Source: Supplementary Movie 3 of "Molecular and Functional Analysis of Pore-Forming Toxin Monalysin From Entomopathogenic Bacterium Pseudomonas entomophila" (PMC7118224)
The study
The authors purify the toxin Monalysin from the insect-infecting bacterium P. entomophila, cleave the pro-form with trypsin to obtain the active form, and study its toxicity, its electrical activity in artificial membranes and its structure by high-speed atomic force microscopy (AFM).

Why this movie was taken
It is a small-area, high-resolution view of purified, trypsin-treated Monalysin (active-Monalysin) on a mica surface in low salt buffer (30 mM NaCl, 10 mM sodium phosphate, pH 7.0). No cells, membrane or fluorescent marker are present; colour shows height, brighter being higher. The two panels show the same scan at two height scales, 0–15 nm and 0–6 nm. The caption assigns 0–15 nm to the right and 0–6 nm to the left, but the brighter right panel suggests the reverse, so this is unsure. Each panel is 40 × 40 nm (120 × 120 pixels scanned), 0.15 s per frame; the printed clock runs from 0.15 to 17.10 s. Playback is 7 frames/s.

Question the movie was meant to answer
What do single active-Monalysin molecules look like at this resolution, how are they built, and do their shape or position change over time?

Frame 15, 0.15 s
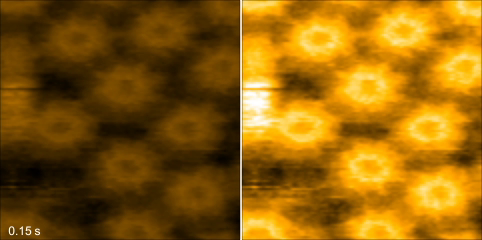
Monalysin is a β-pore-forming toxin that P. entomophila uses to damage the insect gut. In earlier work the purified toxin was an oligomer of about 18 subunits (PMC3182943), described structurally as a double disk: two nine-subunit rings face to face with their membrane-active segments shielded. Protease cleavage is thought to release the rings, each of which can then insert a β-barrel into a host membrane. Here trypsin has already done the cleavage, and there is only mica beneath, so the experiment tests how the activated assemblies are built and whether they move or change shape, not pore opening.

At the start, active-Monalysin is already assembled: seven complete rings and several cut off by the field edge lie flat, each with a raised rim around a central depression. The rims rise only about 4 nm above the lowest floor, whereas pro-Monalysin in the same buffer stands about 9 nm tall in a companion movie, so these are probably single rings released from the double disk. The rims look beaded, as expected for a ring of subunits, though one frame cannot give their number. The depression fits a central channel, but the tip may not reach its floor. Neighbours sit roughly 11 nm apart, in a loose, incomplete layer with vacant patches.

A mass beside one ring at the left edge starts abruptly between scan lines, so it may be a loosely held molecule that moved during the scan. It rises only about 1 nm above the rims, too little for a second ring stacked on top or an uncleaved double disk; an overlapping or jittering ring is likelier.

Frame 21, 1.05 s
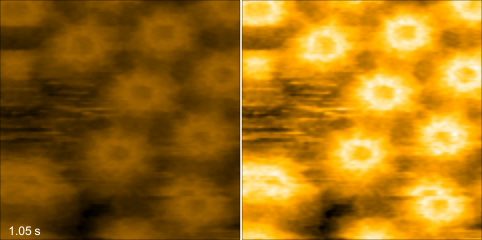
Active-Monalysin rings are changing places without coming apart, so the layer is held only loosely to the mica. The ring beside the tall mass keeps its site until 0.45 s, then shifts roughly half a ring spacing by 0.60 s and a few nanometres more by 0.75 s, ending in the vacant patch below, about 10 nm away. The middle ring just below its old site then moves about 3 nm toward the opening between 0.60 and 0.75 s, and is cut off mid-scan as it goes. The other rings shift less and in differing directions, so stage drift cannot explain this. Thermal motion probably drives it, perhaps with nudges from the tip.

The tall mass fades by 0.60 s, which favours loosely held material that left or spread. Streaks then fill the vacated area, probably a molecule or fragment moving faster than the scan. The relocated ring looks elongated and its depression blurs, perhaps through motion or overlap with a neighbour. The general brightening affects the background too, so it does not show ring growth.

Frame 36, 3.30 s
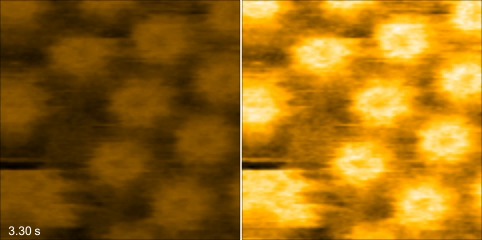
Active-Monalysin rings keep shuffling around the vacancy, and some of the movement is reversible, so neighbours probably hold them only weakly. The relocated ring stays put until 1.80 s. By 1.95 s it has slid about 4 nm back toward its old site, and it lingers within 2–3 nm of there until 2.70 s; at 2.25 s a strip of rim also shows where it had been, as if it jumped mid-scan. By 2.85 s it is back, with an abrupt upper edge at 3.30 s suggesting another jump. The edge ring above descends about 6 nm into the gap in several small steps, and the streaks there largely fade. The lowest complete ring alternates between two positions 2–3 nm apart, while most better-packed rings share a 1–2 nm shift, probably drift.

A distinct depression at 2.25–2.55 s shows that the relocated assembly is still a ring; its elongation may be motion or overlap with a neighbour. By 3.30 s depressions blur in nearly every ring, so a changed tip or tracking is likelier than simultaneous channel closure. None visibly splits into subunits.

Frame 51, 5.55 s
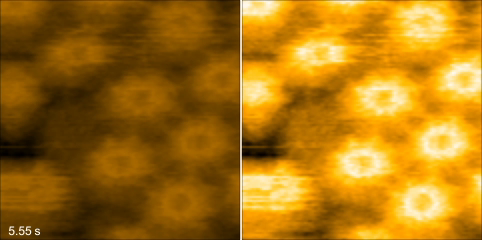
The layer now has two kinds of active-Monalysin: packed rings that mostly stay in place and a less confined ring beside the vacancy that hops back and forth. That relocated ring switches repeatedly between two positions about 4–5 nm apart, nearer its old site at 3.75–3.90 s, away again from 4.05 s, nearer at 4.95–5.10 s, away at 5.25 s, nearer at 5.40 s and away at 5.55 s; around 4.20–4.35 s it also wanders a few nanometres toward the field edge. It may be moving between two shallow resting places, each held for as little as one scan. Its clear depression at 3.75 and 4.80 s shows that it survives these excursions as a ring; its stretched, streaky look at 5.55 s is probably motion or overlap with a neighbour.

Streaks crossing the vacancy at 4.35 s are largely gone by 4.80 s, probably a brief visit by a fast-moving molecule. At 4.65 s the packed ring bordering the vacancy is cut off mid-scan above a band of streaks, yet it is whole and in place at 4.80 s, so even this ring can be disturbed briefly. The upper-left ring jitters by 2–4 nm, and the upper-right ring moves about 4 nm outward by 5.55 s. The lowest complete ring no longer alternates.

Depressions sharpen again across the layer by 4.05–4.35 s, supporting a tip or tracking cause for the earlier blur rather than channel closure.

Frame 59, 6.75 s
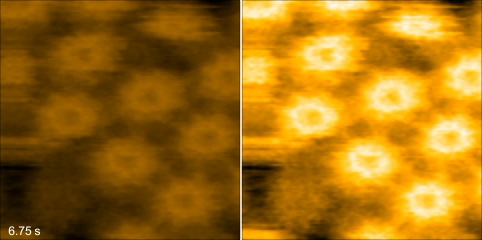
Active-Monalysin's vacancy has just changed places with a ring, showing that an intact assembly can cover nearly a full ring spacing within about one 0.15 s scan. Until 6.30 s the edge ring above hovers in the gap, its outline cut off mid-scan at 6.00 and 6.30 s. By 6.60 s it has withdrawn about 5 nm, and by 6.75 s a complete ring occupies the opened space, roughly 9 nm from the relocated ring's last position, which is now empty. The relocated ring probably returned toward its old site once its neighbour made room, although molecules were not tracked within the scan.

This ring is round, with a clear depression. At 6.15 and 6.60 s the lower ring already had its own depression beside extra edge material, so its earlier elongation was more likely overlap with that material than deformation. Packed rings share only about 1 nm of drift, while the upper-right ring, less hemmed in, shifts about 3 nm. Free space, rather than any change in ring structure, appears to set mobility.

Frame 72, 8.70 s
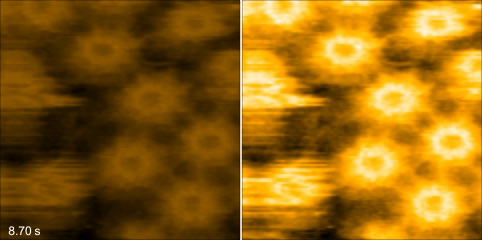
The exchange between active-Monalysin and its vacancy has now run in reverse, so the two sites appear to be interchangeable resting places. The returned ring does not stay settled: by 6.90 s it has shifted about 5 nm toward the field edge, and abrupt upper borders after that suggest mid-scan jumps. It looks streaky at 7.65 s but round again, with a clear depression, at 8.10 s. Streaks enter the vacancy by 8.25 s while the ring is still above it, perhaps a first excursion. By 8.70 s that site is empty and a streaky ring lies in the vacancy about 10 nm below, probably the same molecule.

Until then the vacancy is not simply empty. A flat, grainy disc about as wide as a ring but only about 2 nm high lies in it, with a much deeper floor at the field edge, possibly low-lying protein or molecules moving too fast to resolve.

Less confined neighbours move too. The upper-right ring jumps about 4 nm outward by 8.10 s. The upper-left ring shifts 2–3 nm away by 8.40 s, looking briefly elongated and then rounder, so motion during the scan is likelier than lasting deformation. By 8.70 s the edge ring above is sending streaks into the emptied site. Packed rings move only 1–2 nm. The order suggests that loosened contacts let rings hop, but one sequence cannot establish cause.

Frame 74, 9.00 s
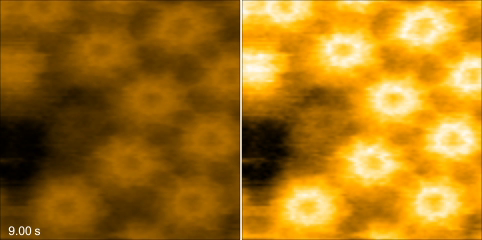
Active-Monalysin rings pull back from the vacancy and open it into a deeper, wider gap. The ring that had dropped into it shifts about 2 nm toward the field edge by 8.85 s, where its upper border is cut off mid-scan. By 9.00 s it has jumped about 5 nm inward and away from the gap. It is now round, with a clear depression, about 12–13 nm from its nearest packed neighbour, so it has probably found a better-supported site. Its streakiness at 8.70 s therefore reflected motion, not damage.

The edge ring above also withdraws by roughly 3–4 nm. Intermediate-height material between the two ends abruptly mid-scan at 8.85 s and is gone by 9.00 s, leaving a floor lower than the other gaps. This may be bare mica, with those gaps filled by low-lying or fast-moving protein, although levelling could exaggerate the depth. The upper-right ring drifts about 2 nm inward, while packed rings barely move. The general brightening is not ring growth.

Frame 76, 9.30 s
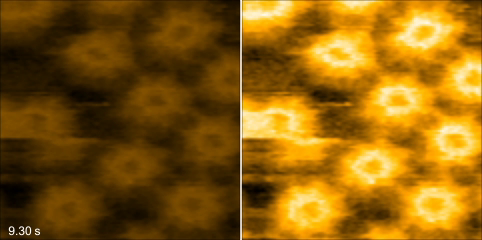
Active-Monalysin refills the deep gap: after 9.15 s, a ring crosses nearly a full ring spacing in about one scan. At 9.15 s the edge ring above is still in place but streaky, as if already jittering, and the gap below remains open. By 9.30 s that site is empty, and a ring with a distinct depression lies about 9–10 nm away, lower and further inward. It is probably the same molecule, although one entering from outside the field cannot be excluded.

The ring merges with tall material at the field edge, perhaps a neighbour. Both end abruptly mid-scan, and a lower, inward-shifted shelf continues below, so something moved again during imaging. The vacated site has a grainy, intermediate-height floor rather than a deep one, which fits low or fast-moving protein but could also reflect levelling.

The lower ring that hopped earlier now barely moves, supporting a better-held site. A ring at the upper border shifts about 3–4 nm toward the field edge, while packed rings hold position.

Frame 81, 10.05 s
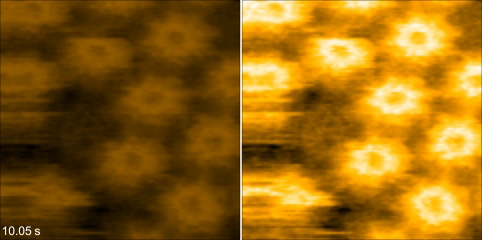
Active-Monalysin undoes the last hop, and a ring that had seemed settled breaks loose. The ring filling the gap stays within 3–4 nm of its new site until 9.60 s, when a bright line crossing its depression suggests motion during the scan. By 9.75 s it has retreated about 7 nm toward the field edge and its former site, and the streaky tall edge material has disappeared. It wavers by 2–5 nm, still round at 9.90 s, and leaves streaks beneath it at 10.05 s.

The lower ring makes a brief 2–3 nm excursion at 9.45 s and returns by 9.60 s. By 10.05 s it has lurched about 4 nm toward the deep gap, smeared and cut off below. Its site was therefore only temporarily stable, contrary to my earlier reading of better support.

At 9.90 s, deep and grainy intermediate floors lie along the same scan lines, so levelling alone cannot explain them; low or fast-moving protein is plausible. Packed rings largely hold position.

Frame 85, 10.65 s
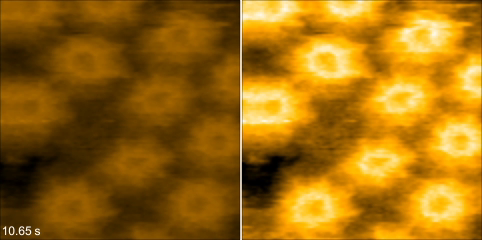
Active-Monalysin rings resettle around the gap, and a ring that had broken loose proves intact. The lower ring, smeared at 10.05 s, is round with a clear depression by 10.20 s, so the smear was motion. At 10.35 s it is cut off mid-scan as it moves again; by 10.50 s it has retreated about 4–5 nm inward and away from the gap, where it stays. It again lies about 13 nm from its nearest packed neighbour, so this may be the resting place it left.

The edge ring above, fragmented into streaks at 10.20 s, reappears by 10.35 s about 5 nm closer to the gap and then holds still. In that same step the upper-left ring shifts about 3 nm toward the space it vacated, suggesting that neighbours share free space, though not which moved first.

The deep floor now spans the opening between edge and lower rings, probably bare mica. Packed rings move about 1 nm together, mostly drift; one slit-like depression at 10.65 s is not enough to claim deformation.

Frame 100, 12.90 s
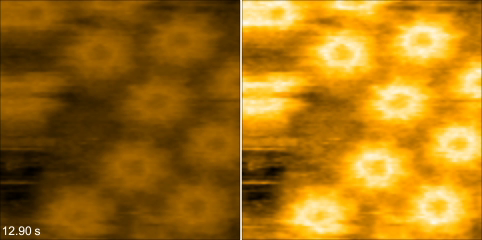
Active-Monalysin rings make large excursions and return, so the loose rings seem to move among a few recurring resting places. The upper-right ring has left its site by 10.80 s, exposing a grainy, intermediate-height floor, while streaks and then tall material appear at the field corner about 9 nm away. A complete ring is back nearby by 11.25 s and in place by 11.55 s; it is probably the same molecule, though an exchange cannot be excluded.

The lower ring makes two separate excursions. By 11.25 s it has jumped about 6 nm toward the deep gap, its upper border cut off mid-scan, but by 11.55 s it is back at its site. It leaves again by 11.85 s, holds about 4 nm away, round with an open depression, until 12.15 s, looks squat as it starts back at 12.30 s, and is home by 12.45 s. While it is away, a low floor opens on its departed side, probably bare mica around a low, grainy patch. The edge ring holds its place until 12.15 s, then appears stretched at 12.45 s, about 5 nm farther from the gap at 12.60 s, back by 12.75 s and in two strips by 12.90 s, consistent with jumps during the scan. The upper-left ring has already shifted 2–3 nm away by 12.00 s.

Packed rings move only about 1 nm. The central ring's slit-like depression is round by 10.95 s, arguing against lasting deformation.

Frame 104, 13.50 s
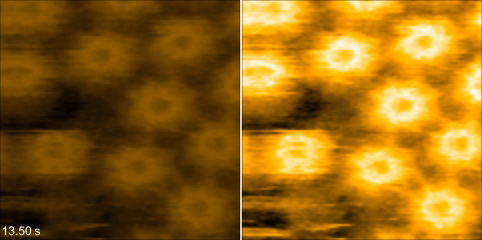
Active-Monalysin's lower ring breaks loose again and crosses about a full ring spacing, this time in two visible steps. It holds its site until 13.20 s. By 13.35 s it has moved roughly 5 nm toward the field edge, smeared as if jittering, and by 13.50 s it lies another 6 nm or so up into the gap. Its outline now starts and stops abruptly, with bright lines crossing the depression, so it probably jumped during the scan and may not have settled.

The edge ring, stretched at 13.20 s, is a ring again by 13.35 s and about 4 nm farther from the gap than at first. Its retreat and the first step fall within the same scan or two, so rings again seem to share free space, though which yields first is unclear. The vacated site shows a streaky, intermediate floor with low patches, probably mobile protein over mica.

The upper-right ring flattens and slants, then is round by 13.50 s with little net shift, more likely jitter than lasting deformation. Other packed rings largely hold position.

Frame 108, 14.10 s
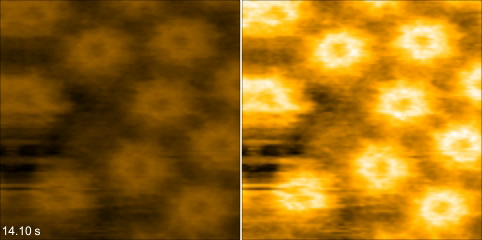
Active-Monalysin's lower ring rests near the site it reached in the gap, then falls back, so the excursion was a brief stay rather than a permanent hop. From 13.50 to 13.80 s it stays within about 1 nm, first looking squat or crossed by lines, and by 13.95 s, after shifting less than 2 nm, it is round with a clear depression. The flattening was therefore probably jitter during the scan. By 14.10 s it has dropped about 5 nm, back near the intermediate position it passed through at 13.35 s.

The edge ring moves about 4 nm into the gap by 13.65 s, ending roughly 10 nm from the lower ring, and shows a ragged margin at 13.80 s. Crowding may have encouraged the retreat, but the delay leaves thermal escape or tip nudging equally possible.

The retreat leaves very low streaks, probably bare mica, broken by higher lines that suggest passing protein. Grainy, low patches persist in the sites the ring leaves, perhaps low-lying protein. Packed rings move only about 1 nm.

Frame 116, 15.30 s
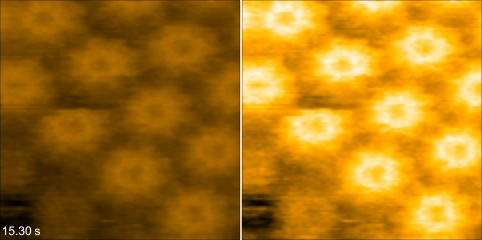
Active-Monalysin's loose lower ring hops into the gap, falls back and hops in again, so it keeps switching between the same two areas without either holding it firmly. At 14.25 s it survives only as a strip cut off above and below, probably because it jumped during the scan, and at 14.40 s it is a ragged ring still in the lower area. By 14.55 s a squat, slanted ring lies about 12 nm away in the gap. By 14.70 s a round ring has dropped about 7 nm back, where it stays through 15.00 s; by 15.15 s a ring is in the gap again, and at 15.30 s it is within about 1 nm of there with an open depression. The returns make one molecule likely, and argue that its slanted shape was motion, not deformation.

The edge ring moves out of the way before each hop is seen. It withdraws about 6 nm between 14.25 and 14.40 s, advances about 3 nm as the lower ring falls back, then withdraws about 3 nm again by 15.00 s. Its retreat may therefore free the space, though tip nudging remains possible. A low, grainy disc about as wide as a ring, some 2 nm high beside rims near 5 nm, lies in the emptied lower area next to probable bare mica; it may be low-lying or fast-moving protein. Packed rings shift about 1 nm together, mostly drift.

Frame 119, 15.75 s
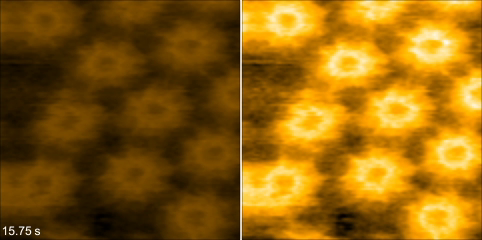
Two active-Monalysin rings take turns in the gap: the loose lower ring leaves it, and the edge ring probably takes its place. At 15.45 s the lower ring is a smeared strip, cut off above and below and about 3–4 nm back from its 15.30 s position, as if jumping during the scan. By 15.60 s it is probably the streaky ring about 10 nm farther down, near its earlier site, while the edge ring has advanced roughly 4 nm. By 15.75 s the edge site is empty and a round ring occupies the gap about 8–9 nm further on, 11 nm from the lower ring.

The lower ring's departure precedes this entry, which fits rings exchanging free space, though tip nudging remains possible. The gap is evidently a shared resting place, not one molecule's site. Tall material beside the lower ring may be another ring at the field edge, perhaps helping to hold it.

The packed ring cut off below at 15.60 s is whole again, and clear depressions show intact assemblies; the general dimming is not height loss.

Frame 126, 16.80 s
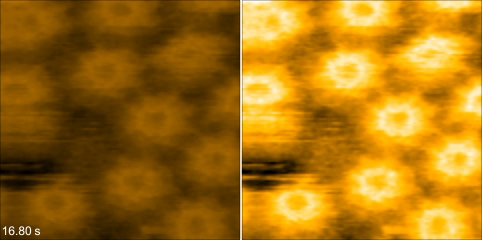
Active-Monalysin's shared resting place empties again, and the upper-left ring, which had so far only shifted by a few nanometres, is now jolted as well. The ring in the gap slides about 6 nm toward the field edge by 15.90 s and another 2–3 nm by 16.05 s, while the ring in the corner above it shifts about 4 nm outward in that second step. At 16.65 s the edge ring is frayed into streaks reaching into the gap; by 16.80 s its ring outline lies about 4–5 nm back and ends abruptly above a streaky shelf, as if it jumped mid-scan.

The lower ring drops about 7 nm by 16.35 s, returns by 16.50 s, then drops about 4 nm again and is round by 16.80 s. The tall material beside it has largely gone by 16.05 s, so any hold it gave was temporary.

The upper-left ring, which borders both the gap and the upper-right ring, is squat and cut off below at 16.20 s, jagged and displaced about 4 nm at 16.35 s, and spiky at 16.50 s, but round and back by 16.65 s. The rings farther from the gap move only about 1 nm. Mobility therefore probably depends on neighbours and open space rather than on a separate kind of assembly.

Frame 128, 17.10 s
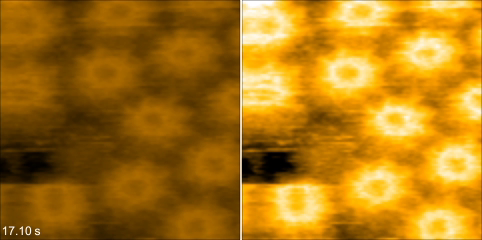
Active-Monalysin ends the movie as it began, with intact rings in a layer that is still rearranging. The lower ring dips only about 1 nm and looks squat at 16.95 s, then is back by 17.10 s with an open depression. Its upper border is cut off along one scan line, so its tall outline is probably a mid-scan jump, not stretching. The edge ring stays within about 1 nm, but bright lines cross its depression by 17.10 s, suggesting jitter.

The shelf beneath the edge ring is lower by 16.95 s, and streaks over the gap give way to a clean deep floor, as if mobile protein had left probable bare mica. Grainy, intermediate floor persists inward along the same scan lines, again arguing against levelling alone. The upper-right ring, slanted at 16.80 s, is rounder by 16.95 s, and packed rings barely move.

Over 17 s, rings change position repeatedly, but no lasting shape change or disassembly is evident. Thermal motion and tip nudging remain unseparated, and pore opening untested.

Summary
Monalysin is a β-pore-forming toxin. In other structural work, nine-subunit rings stack face to face in the pro-form, and cleavage is thought to free them for membrane insertion. Here, active-Monalysin is already assembled at 0.15 s into flat rings about 11 nm apart, forming a loose layer on mica. Rings hemmed in by neighbours mostly share slow drift, while those beside the vacancy hop. One relocates by 0.75 s, switches repeatedly between two positions 4–5 nm apart until 6.60 s, and a ring reappears near its old site at 6.75 s, again with an open depression. The vacancy is reoccupied by 8.70 s, left open at 9.00 s and refilled at 9.30 s. The lower ring breaks loose around 10.05 s, enters the gap at 13.50 s and again by 14.55 s and 15.15 s, and a different ring, probably the edge ring, is there at 15.75 s. By 17.10 s the deep gap is open again. Moving rings look smeared, cut off or squat, then round. Weak adhesion and free space probably set mobility; thermal motion and tip force remain unseparated.

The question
Largely answered for shape and position, partly for build. The particles are assembled rings, each with a raised, beaded rim around a central depression; the rim crest is about 4.5–5 nm across. Rims stand about 4.5–5 nm above the deepest floor, half the 9–10 nm of pro-Monalysin in the same buffer in a companion movie, so these are probably single rings rather than stacked pairs. Single frames do not allow a subunit count. Pooled over hundreds of views, however, rim beading repeats eightfold more strongly than sevenfold or ninefold, and the eightfold pattern tends to keep its orientation from frame to frame. That differs from the nine expected, and stays provisional because tip shape or packing could contribute. The depression's true depth is unknown. Position clearly changes: compare 0.15, 6.75, 10.05 and 15.75 s, with jumps of about 9–11 nm within roughly one 0.15 s scan. Lasting shape change is not seen; distorted rings become round again (10.05 to 10.20 s, 16.35 to 16.65 s). Faster or smaller conformational changes would be missed.

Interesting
First, rings survive repeated hops without visible disassembly. Contacts within a ring are probably much stronger than its contacts with mica or neighbours. I am fairly sure for these 17 s, though identities were inferred. Faster imaging, and varying salt or mica charge, would test this.

Second, free space seems to govern mobility: about a third of single-scan steps beside the gap exceed 2 nm and almost none among packed rings, the edge ring withdraws before the lower ring's hops at 14.55 and 15.15 s, and different rings use the gap (15.30–15.75 s). This suggests loose crowding rather than fixed sites. I am only moderately sure, because the gap lies at the field edge where the scan line begins or ends, and a fast-scanned tip can disturb even tightly bound proteins in other work (PMC7496922). Steps next to the gap show no clear bias along the scan lines, which gives no sign of simple dragging. Shifting the scan area, and varying surface density, tapping force and scan direction, would separate these causes.

Third, emptied sites often hold a flat, grainy disc about as wide as a ring and only about 2 nm high, beside a floor near zero (6.90–7.80, 10.95 and 15.15 s). Low-lying or fast-moving protein could cover the mica, possibly including unassembled subunits. I am unsure, since feedback errors remain possible. Repeated line scans, height histograms, a protein-free control and imaging after rinsing would help.

